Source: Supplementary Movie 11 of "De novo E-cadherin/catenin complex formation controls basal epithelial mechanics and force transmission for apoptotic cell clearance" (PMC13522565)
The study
The authors make some cells of early zebrafish embryos apoptotic by mosaic expression of the pro-apoptotic protein Bax, film the surface epithelium, which can engulf dying cells, and test what the adhesion receptor E-cadherin does in this.

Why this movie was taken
It tests acute block of E-cadherin with DECMA-1, an antibody against its extracellular domain, injected into the blastula cap at 50% epiboly (about 5.5 h post fertilization; about 4.5 h if this is Movie 10). Left column: control embryo injected with medium; right column: DECMA-1-injected embryo. Top row: epithelium; bottom row: embryo interior. Cyan: Lifeact-GFP (F-actin). Red: Lyn-tdTomato, a membrane marker co-expressed with Bax, marking apoptotic targets. Live confocal stacks; printed clock runs from 0 to about 2 h 17 min. Scale bar 50 µm.

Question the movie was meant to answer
How does the amount, size and location of red material in the epithelium and interior change over time, and does this differ between the two embryos?

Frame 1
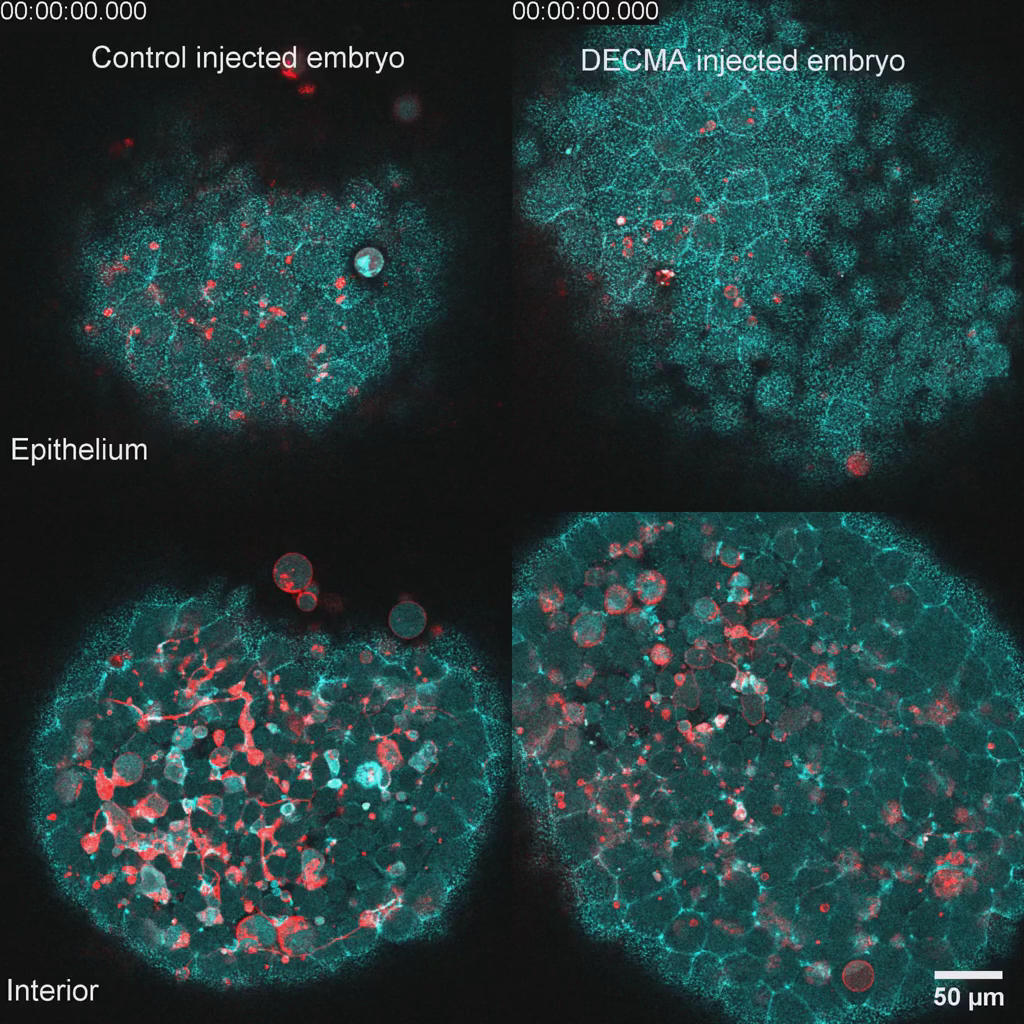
The surface epithelium of the early zebrafish embryo, the enveloping layer, is a thin sheet of flat cells sealed by actin-rich junctions over loosely packed deep cells. Other work shows that this sheet doubles as a phagocyte before professional ones exist: its cells extend actin-driven cups around dying neighbours and digest them. E-cadherin holds both layers together, so blocking its extracellular domain with DECMA-1 could impair target capture directly, or indirectly by loosening tissue.

Clearance is probably already under way. In the control, many small Lyn-tdTomato particles lie within the Lifeact-outlined epithelium, consistent with engulfed fragments, although one plane cannot prove they are internalised. Beneath it, Bax targets range from rounded bodies to stretched, branched shapes squeezed between unlabelled deep cells, suggesting that many are still attached to or deformed by neighbours. A few round, labelled cells lie outside the embryo.

In the DECMA-1 embryo, epithelial particles look sparser and are clustered on one side. Interior targets are mostly round bodies and fragments, as expected if adhesion is weakened. Part of its surface shows separate, rounded cells with dark gaps rather than a polygonal sheet, perhaps disrupted epithelium or deep cells exposed by the optical plane. Mosaic target load and viewing angle also differ, so this frame is a baseline, not an effect.

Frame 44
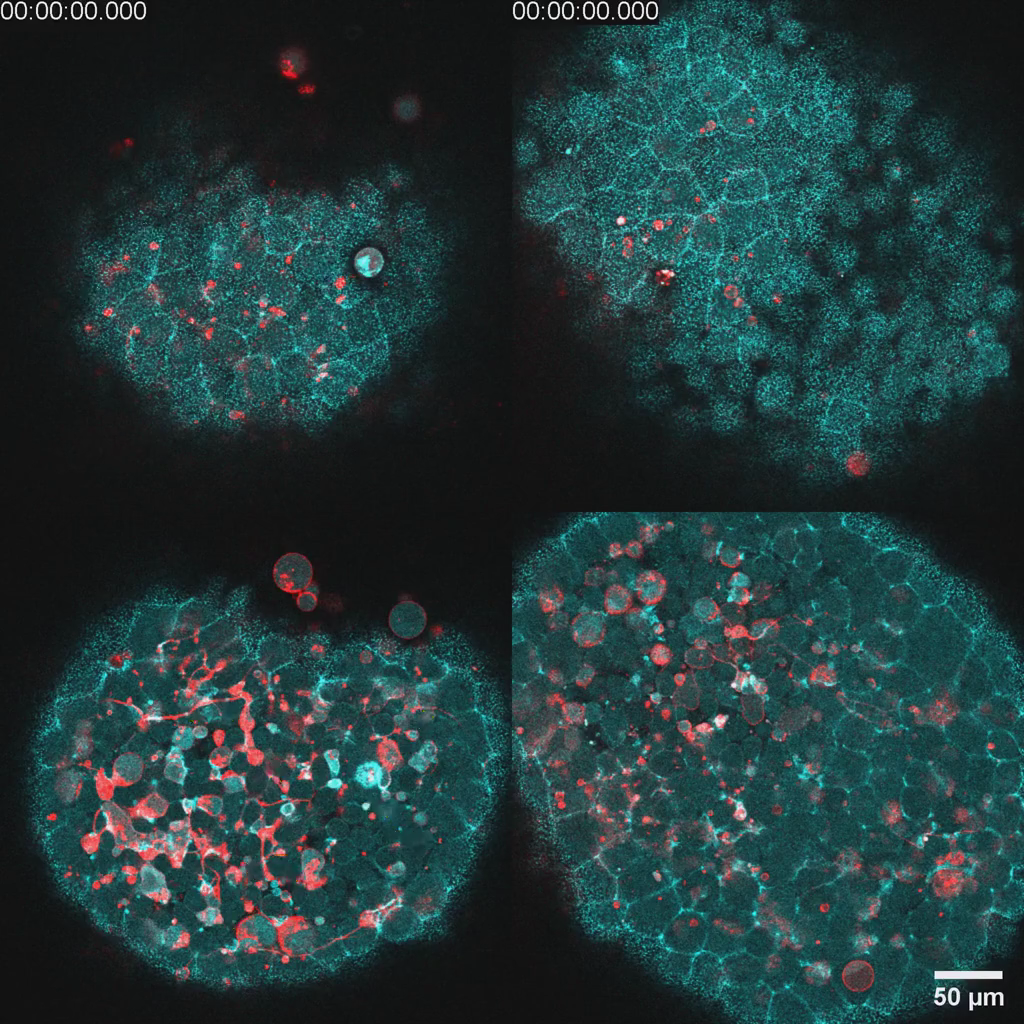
Neither embryo has moved on biologically: the clock is still at zero and every cell and particle keeps its place, so this is the same time point held still and says nothing yet about uptake or clearance rates.

During the hold, the authors' pointers in the control pick out two pools of dying material. One is small Lyn-tdTomato particles within the epithelium, probably fragments its cells have already engulfed. The other is small, rounded bodies scattered among the deep cells, probably apoptotic fragments still awaiting capture. If the epithelium is clearing the interior, the second pool should shrink as the first grows, although fragments drifting out of the plane or being eaten by deep cells would also deplete it.

These rounded bodies in the control weaken my earlier link between round targets and lost adhesion in the DECMA-1 embryo, because fragmentation during apoptosis produces them with E-cadherin unblocked.

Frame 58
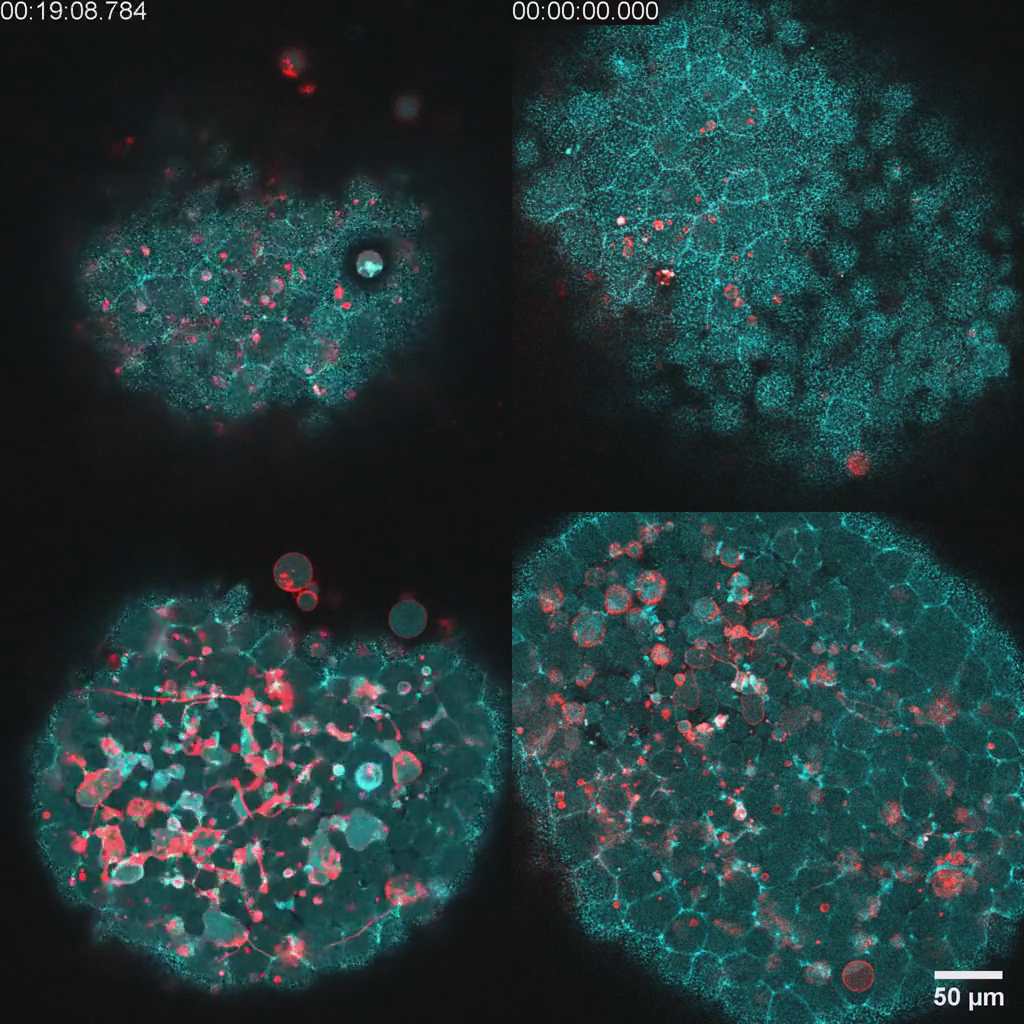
Only the control embryo advances here; the DECMA-1 side is still held at zero, so no comparison is possible yet. Over 19 minutes the control interior is remodelled but not emptied. Bax targets shift, round up and change branching within minutes, and the Lyn-tdTomato load among the deep cells stays heavy. A long, thin process in the upper interior persists throughout, while the branched material above it breaks into smaller pieces or leaves the plane. Probably, dying cells stay tethered and are pulled out by moving neighbours or by their own actomyosin contraction as they fragment.

In the epithelium, particles are rearranged, with no clear gain in number. Several now look like small rings, as expected for membrane-bound fragments inside phagosomes, though a membrane marker would also outline free apoptotic bodies. No capture can be followed from start to finish. Ongoing fragmentation may be resupplying targets, so the interior need not shrink even if uptake continues.

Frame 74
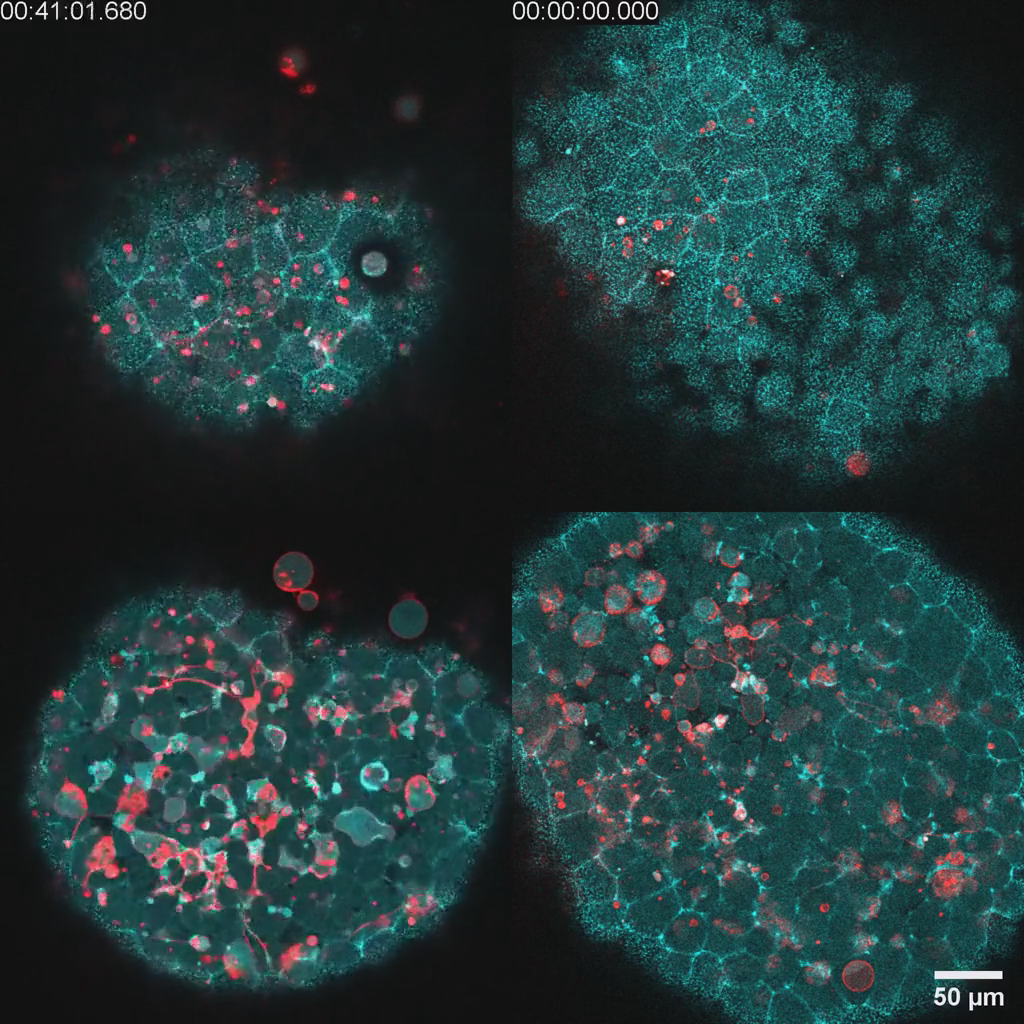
The control's deep layer now starts losing Bax-target material while its epithelium gains it, the first sign of transfer between them. Over these 22 minutes Lyn-tdTomato cover of the deep section falls from about 10% to 9%, as the network thins into clumps with more unlabelled deep cells between them. In the epithelial section it doubles, from about 1.7% to 3.3%, mostly after 00:25, as particles become more numerous (about 36 to 46), larger, rounder and more solid. This fits continuing uptake and compaction in phagosomes.

Detached labelled bodies outside the embryo keep their brightness in both sections, so bleaching or a large focus shift is unlikely. Epithelial junctions also sharpen, so a slightly deeper section may add to the gain, and deep cells may eat some of the interior material.

The long upper process bows into an arc without clear shortening, and the thick trunk beside it persists. One rounded interior cell keeps a strong Lifeact ring around Lyn-tdTomato material, with a small Lyn-outlined vesicle beside it; it could be a phagocytic deep cell or a blebbing, dying one. The DECMA-1 embryo is still held at zero.

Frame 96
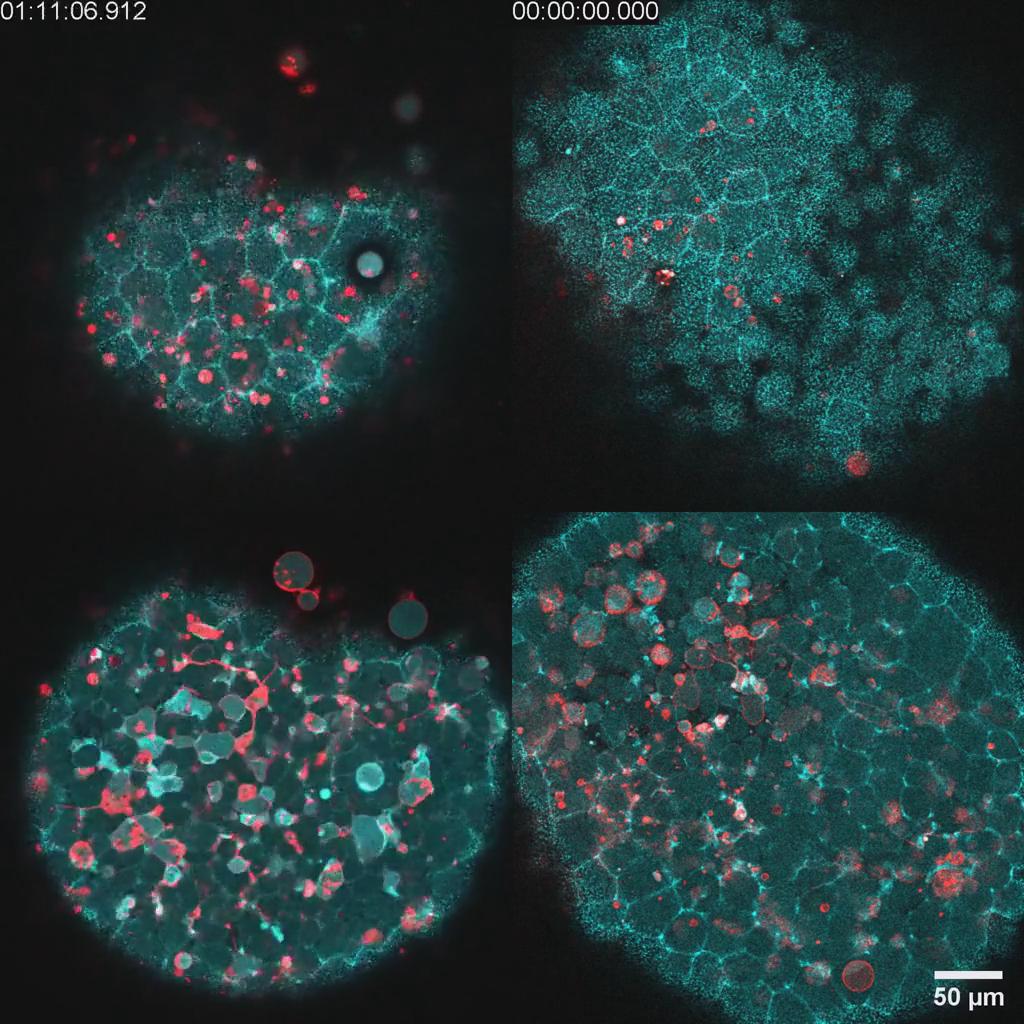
The control's deep layer keeps losing Bax targets and its epithelium keeps gaining them, which strengthens the case for uptake. Lyn-tdTomato cover of the deep section drops from about 9% to 7%, while in the epithelial section it climbs from about 3.3% to 5.4% and particles rise from about 46 to 62. The clearest arrival comes at about 01:03 to 01:04: within two frames a round body about 11 µm across appears inside the outline of one epithelial cell that held only small specks there, and it then stays put. It probably entered from below, so the capture itself lies outside this section.

One large target near the margin, trailing a thin process, fades within about five minutes around 01:01 to 01:06. A blurred patch remains at its place, so it probably moved mostly out of plane rather than being digested. The upper trunk persists and its long process still spans several cells.

The rounded cell with the strong Lifeact ring becomes a smooth sphere with diffuse signal. Its actin cortex has probably broken down, favouring a dying cell over a phagocyte. The DECMA-1 embryo remains at zero.

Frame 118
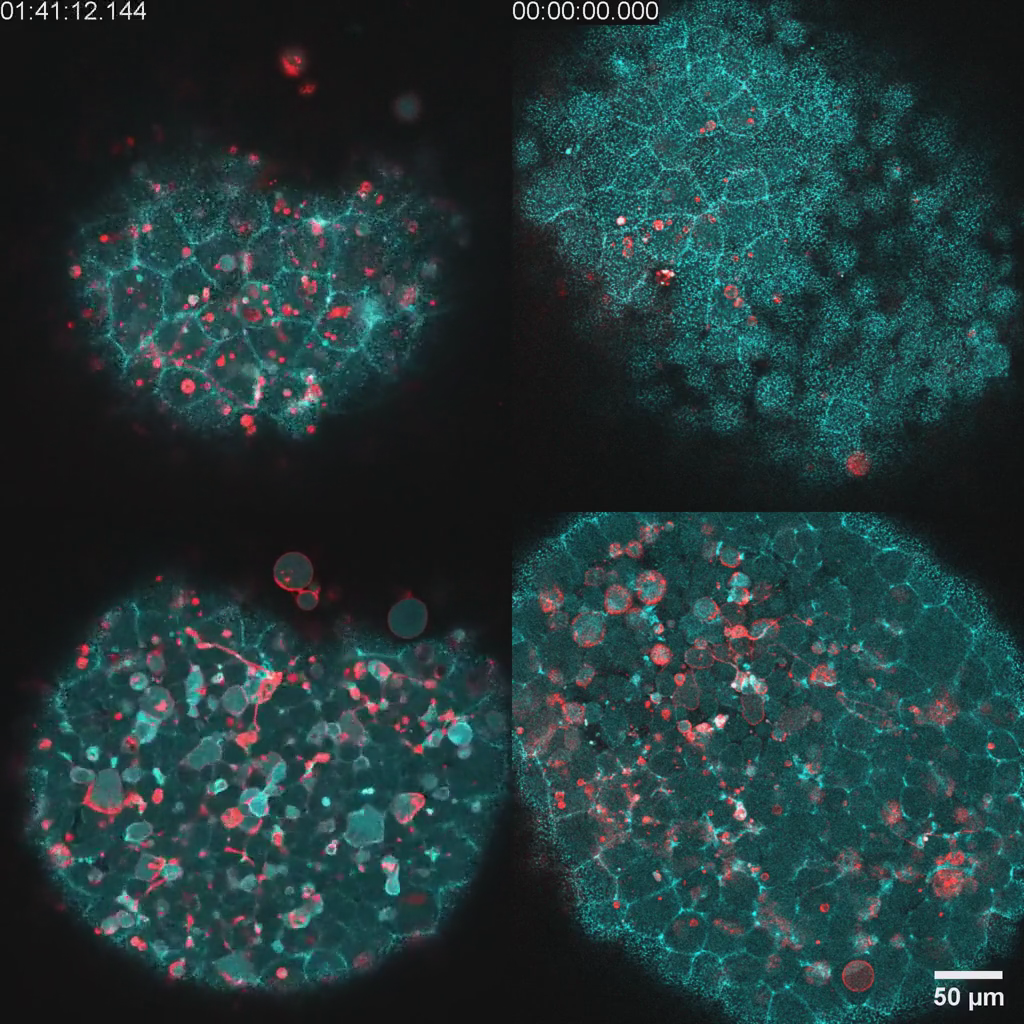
The control's remaining Bax targets are being broken up further, but transfer to the epithelium is slowing. Lyn-tdTomato cover of the deep section falls from about 7% to 6%, while epithelial cover edges up from about 5.4% to 5.9%, as if uptake were nearing balance with digestion or supply. The cluster on the lower left thins, the clump near the upper margin fragments, and the long upper process persists with its trunk. Another large target loses its outward trailing process in the last few minutes and keeps a crescent of membrane label, probably through detachment or retraction.

The smooth sphere, about 19 µm across, vanishes from both sections within a single 82-second interval at about 01:31, leaving a small Lifeact-rich remnant in the deep section. That is too abrupt for digestion, so it probably lysed or was expelled. The dark gap around it in the epithelial view fills in the same interval, faster than cells would crawl across it, so a fluid-filled pit may have collapsed.

The 11 µm body that arrived earlier stays within its epithelial cell. A large pale deep cell repeatedly changes lobes. This could be living, bleb-driven movement, or apoptotic blebbing, since its diffuse Lifeact is nearly twice its neighbours'. The DECMA-1 embryo remains at zero.

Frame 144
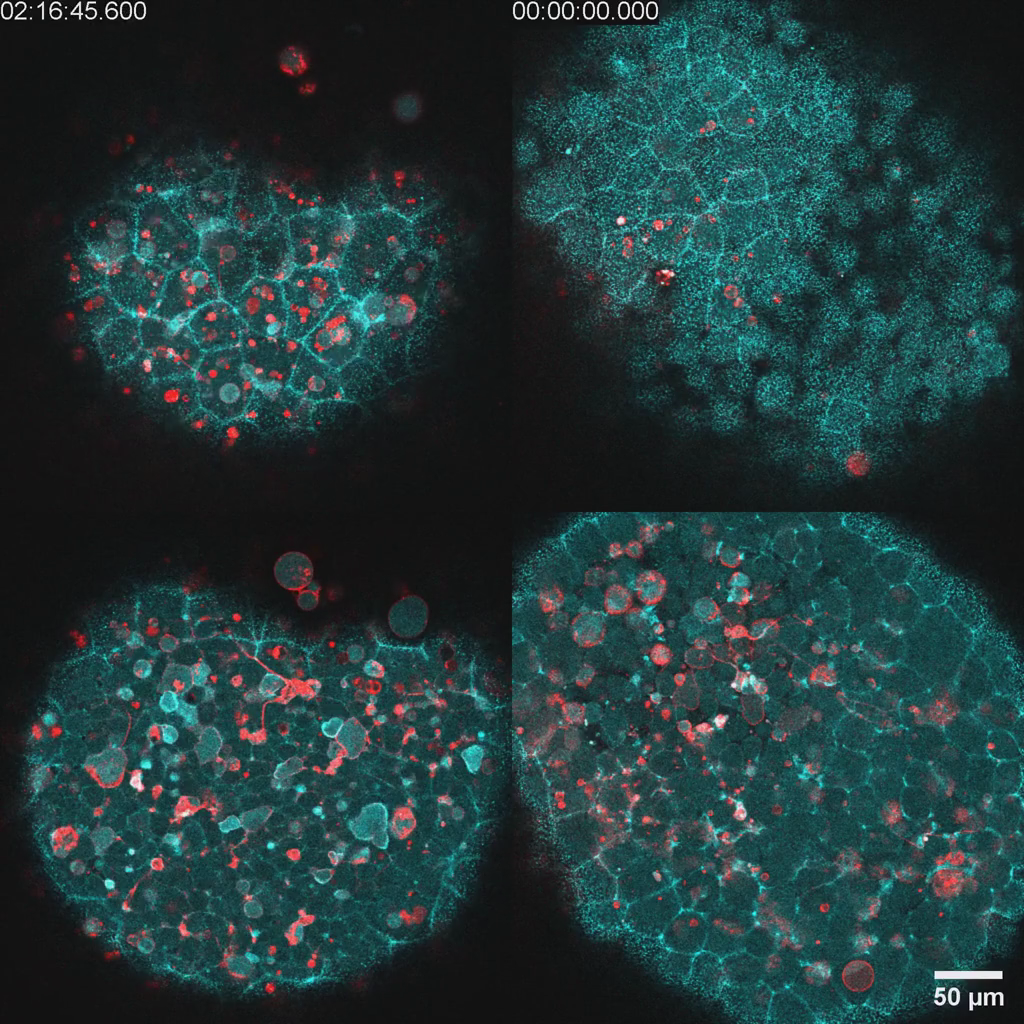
Net clearance in the control has stalled, leaving only part of its Bax-target material removed. Lyn-tdTomato cover of the deep section holds near 6% over these 35 minutes and epithelial cover also stays near 6%, so further loss, uptake and digestion must roughly balance in these planes. Several large interior targets remain, and the branched upper trunk keeps its process throughout. A Lifeact-rich string of deep cells or fragments on the left brightens for about 20 minutes, then separates into rounded bodies, probably through cortical contraction and fragmentation.

Epithelial cells now contain more conspicuous large, hollow or ringed bodies alongside compact particles. These fit large phagosomes holding fragments at different stages of digestion, but some may be deep bodies pressed against the sheet. The sharper, grainier final image exaggerates fine detail.

A thin process becomes visible from about 02:00 on the inner side of the large crescent-marked target, opposite the outward one lost before. It is therefore a different process, or one newly in plane, and does not show that the earlier one survived. The DECMA-1 embryo remains at zero.

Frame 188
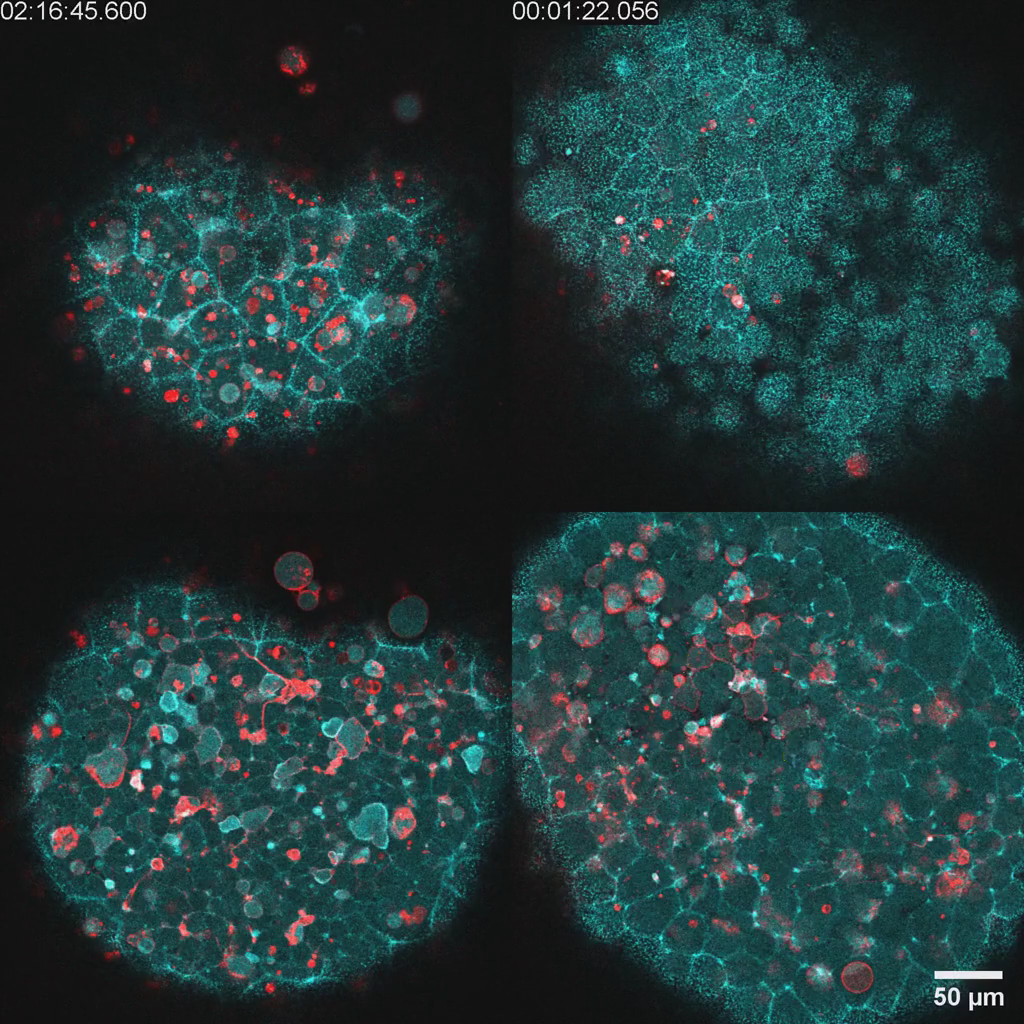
The DECMA-1 embryo has now started its own sequence, while the control is held at its endpoint. Over the first 82 seconds its targets shift and change shape but are not visibly cleared. Among the deep cells, the large round Lyn-tdTomato bodies keep their grouping, while smaller fragments near the central dark gaps rearrange, probably jostled by moving neighbours or sampled at a slightly different depth. Unlabelled deep cells away from this cluster still meet closely along Lifeact-marked contacts, so any loss of adhesion is not a wholesale dissociation of the tissue.

Its epithelial particles remain few and mostly in the same region; one beside a junction becomes more conspicuous, but no capture can be followed. The separate rounded surface cells persist.

In the held control, the authors' pointers mark both compact particles and larger pale spheres in the epithelium. They probably regard these as engulfed targets, which favours the phagosome reading but does not prove internalisation.

